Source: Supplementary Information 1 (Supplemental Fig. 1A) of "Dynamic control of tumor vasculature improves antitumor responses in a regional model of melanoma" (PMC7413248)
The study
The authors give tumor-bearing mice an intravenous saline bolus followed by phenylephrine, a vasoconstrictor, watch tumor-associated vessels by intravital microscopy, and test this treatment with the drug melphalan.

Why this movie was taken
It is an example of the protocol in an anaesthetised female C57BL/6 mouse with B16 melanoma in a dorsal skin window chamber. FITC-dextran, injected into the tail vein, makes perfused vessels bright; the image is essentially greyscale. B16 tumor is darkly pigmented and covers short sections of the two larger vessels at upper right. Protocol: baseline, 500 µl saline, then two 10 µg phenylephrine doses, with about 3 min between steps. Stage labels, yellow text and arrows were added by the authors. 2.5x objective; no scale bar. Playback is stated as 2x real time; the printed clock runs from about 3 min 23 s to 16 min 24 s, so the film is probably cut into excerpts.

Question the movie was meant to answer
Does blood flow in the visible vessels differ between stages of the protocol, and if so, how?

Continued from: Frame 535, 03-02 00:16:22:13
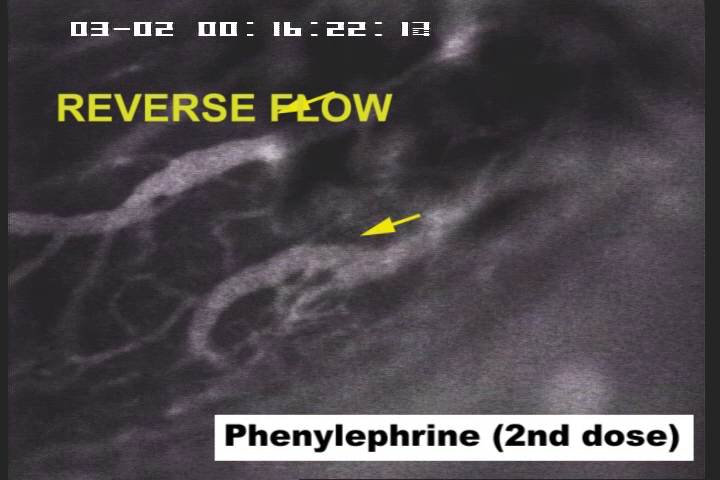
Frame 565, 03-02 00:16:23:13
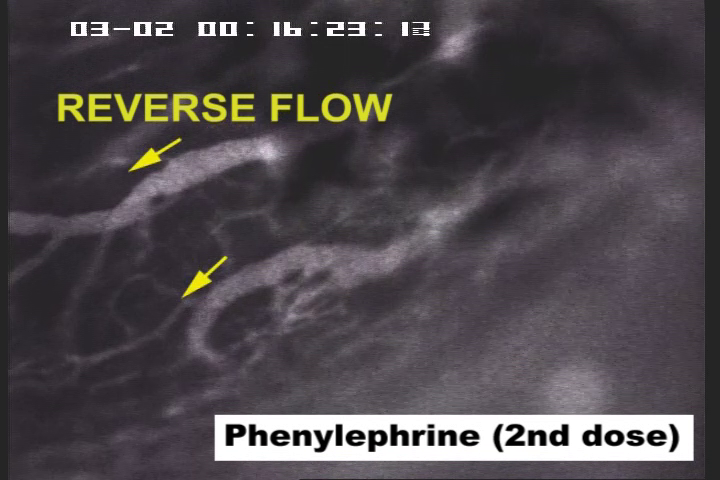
Blood in both large vessels now runs backwards, away from the tumor. Grain in the upper vessel and in the upstream part of the lower one moves upstream at roughly three vessel widths per second, opposite to its baseline direction, so the label of reverse flow is borne out by the blood itself as well as by the arrows. Both vessels keep their calibre, and the skin moves only slightly and steadily, too little to produce this.

The angular microvessels and polygonal mesh stay filled throughout, with no advancing front of dextran. If backflow refilled them, it had largely done so before this excerpt; sharper focus explains their clarity equally well.

That both vessels reverse together makes a shared pressure change likelier than a local blockage in one. I should qualify my suggestion of the mesh as an outlet: a link between two reversed vessels would not be enough, so blood would have to leave through tributaries and other venules upstream. Grain in two thin tributaries, one of each large vessel, does tend to move outward from the large vessels in this period, the reverse of baseline, though this signal is weaker.

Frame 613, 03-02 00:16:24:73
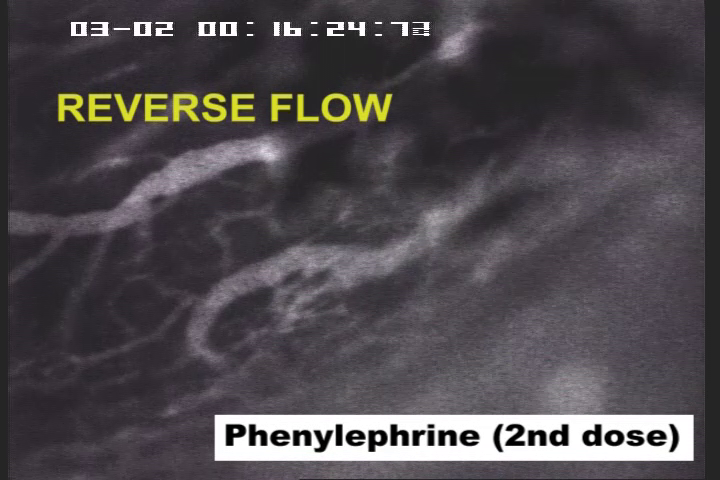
Reversed flow continues for another 1.6 s. Grain in the upper vessel moves away from the tumor at nearly four vessel widths per second, close to its baseline speed in the other direction, and in the upstream part of the lower vessel at nearly three. Both large vessels keep their calibre and dextran filling, so the reversal is not accompanied by visible constriction or dilation here. The motion persists after the arrows have gone. In the lower vessel's stretch nearest the tumor, the direction is unclear.

With those arrows gone, the microvascular link is clearer. A long tributary of the upper vessel descends to meet a thin vessel that runs to the bend of the lower one, where mesh branches also converge. This nearly continuous dextran-filled path strengthens the case for a connection, though a crossing at different depths remains possible. Such a link could let pressure equalise between the two vessels, which might help them respond together. A thin side vessel also arcs into the upper vessel's outer wall; the arrow had partly hidden it, so it has not newly opened.

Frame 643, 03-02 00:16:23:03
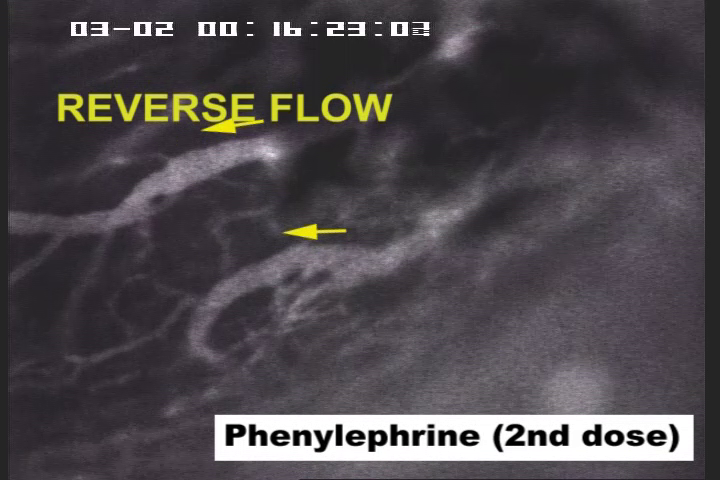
The vascular bed shows no new response: the clock has jumped back to about 16 min 22 s, so this replays the period labelled reverse flow and adds no independent evidence. Both large vessels keep their calibre and side branches, and the grain in both again moves away from the tumor.

The branching tuft that opens into the lower vessel stays filled, without an advancing front of dextran. If that vessel is a venule, the tuft normally drains into it. Under reversal the tuft could keep draining, with its blood carried away from the tumor, or receive blood if pressure in the larger vessel exceeded its own. Constant filling cannot distinguish these.

The film also skips the passage from near-stasis to reversal. Phenylephrine's pressor effect usually fades within minutes, so reversal could reflect the second dose, or uneven recovery of vessels from the first.

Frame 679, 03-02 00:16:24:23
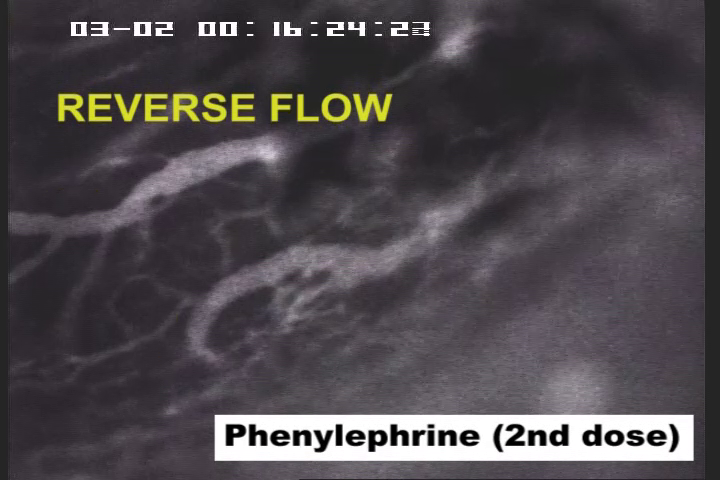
The vascular bed shows no new response: this 1.2 s repeats moments of the period labelled reverse flow, so it adds no independent evidence. Both large vessels keep their calibre, the mesh and tributaries stay filled, and grain in both lumens still moves away from the tumor.

The anatomy shows what reversal demands. The upper vessel narrows away from the tumor and splits into thinner branches, so reversed blood passes from a wide collecting channel into narrower, diverging ones. The lower vessel fades just past its bend, where it probably dives deeper or breaks into small branches; the authors' arrow turned that way, implying an outlet there. Such routes would usually offer more resistance, yet the upper vessel's reversed speed is close to its baseline speed. Either the reversed pressure difference is substantial, or the upstream branches offer little resistance; pressure was not measured.

Across the stages, the large vessels show no obvious calibre change while their blood runs toward the tumor, nearly stops and then runs back. Shifting pressures elsewhere are therefore likelier causes than local constriction.

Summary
Blood in these two large vessels, probably venules collecting from skin near the melanoma, moves according to pressure differences across the network. FITC-dextran marks the lumens; grain within them, probably unlabelled red cells among labelled plasma, shows how blood moves.

At baseline (3:23–3:25) blood ran toward the tumor in the upper vessel and the upstream part of the lower one, at about four vessel widths per second, fed by thin tributaries. After saline (8:02–8:05) it kept that direction, perhaps faster in the upper vessel; the dimmer signal probably reflects dilution and a camera or lamp change. After the first phenylephrine dose (13:36–13:38) blood nearly stopped, creeping toward the tumor at about half a width per second. After the second (16:22–16:24) it ran away from the tumor, at about three to four widths per second.

Constriction of feeding arterioles outside the view probably removed and then inverted the pressure gradient; no pressure was measured. Brief skin lurches, probably breaths, occurred at baseline and during the near-stasis. Replayed excerpts added no independent evidence.

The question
Yes, flow differs between stages, and the movie shows it in the blood itself as well as in the labels. In the upper vessel and the upstream part of the lower one it runs toward the tumor at baseline and after saline, falls to roughly an eighth of baseline speed after the first phenylephrine dose (13:37–13:38), and reverses after the second (16:22–16:24). The upper vessel's reversed speed is close to its baseline speed; the lower vessel's is roughly two thirds. "Stasis" is thus near-stasis, at least in the second after the lurch. A rise in speed after saline is only suggestive. Both vessels stay open without obvious calibre change, so neither near-stasis nor reversal is explained by their collapse. This is one animal, with brief excerpts, no untreated time control and no view of the transitions.

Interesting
First, flow near the tumor does not follow the authors' arrows. At baseline and after saline, grain in the lower vessel's stretch nearest the tumor moves away from it, and grain at the bright spot beyond the upper vessel's pigmented stretch moves toward the tumor. In the lower vessel, reversal could be the spread of an existing counter-stream after the opposing one weakens. I am fairly confident of the motion, but overlapping vessels could explain it. Confocal or two-photon stacks with tracked labelled red cells would test it.

Second, thin tributaries that drained into the large vessels at baseline seem to carry blood outward during reversal, so they may be the outlet. A mesh also appears to link the two vessels and could help them respond together. I am moderately confident of the tributaries' reversal and less so of the link. Faster imaging in focus at that level would help.

Third, the large vessels kept roughly the same calibre despite phenylephrine. They may have little contractile smooth muscle, or the response may lie in arterioles upstream. I am fairly confident there was no large change, but not of the cause. Measuring arterial pressure, imaging the feeding arterioles and staining for smooth-muscle actin would help.

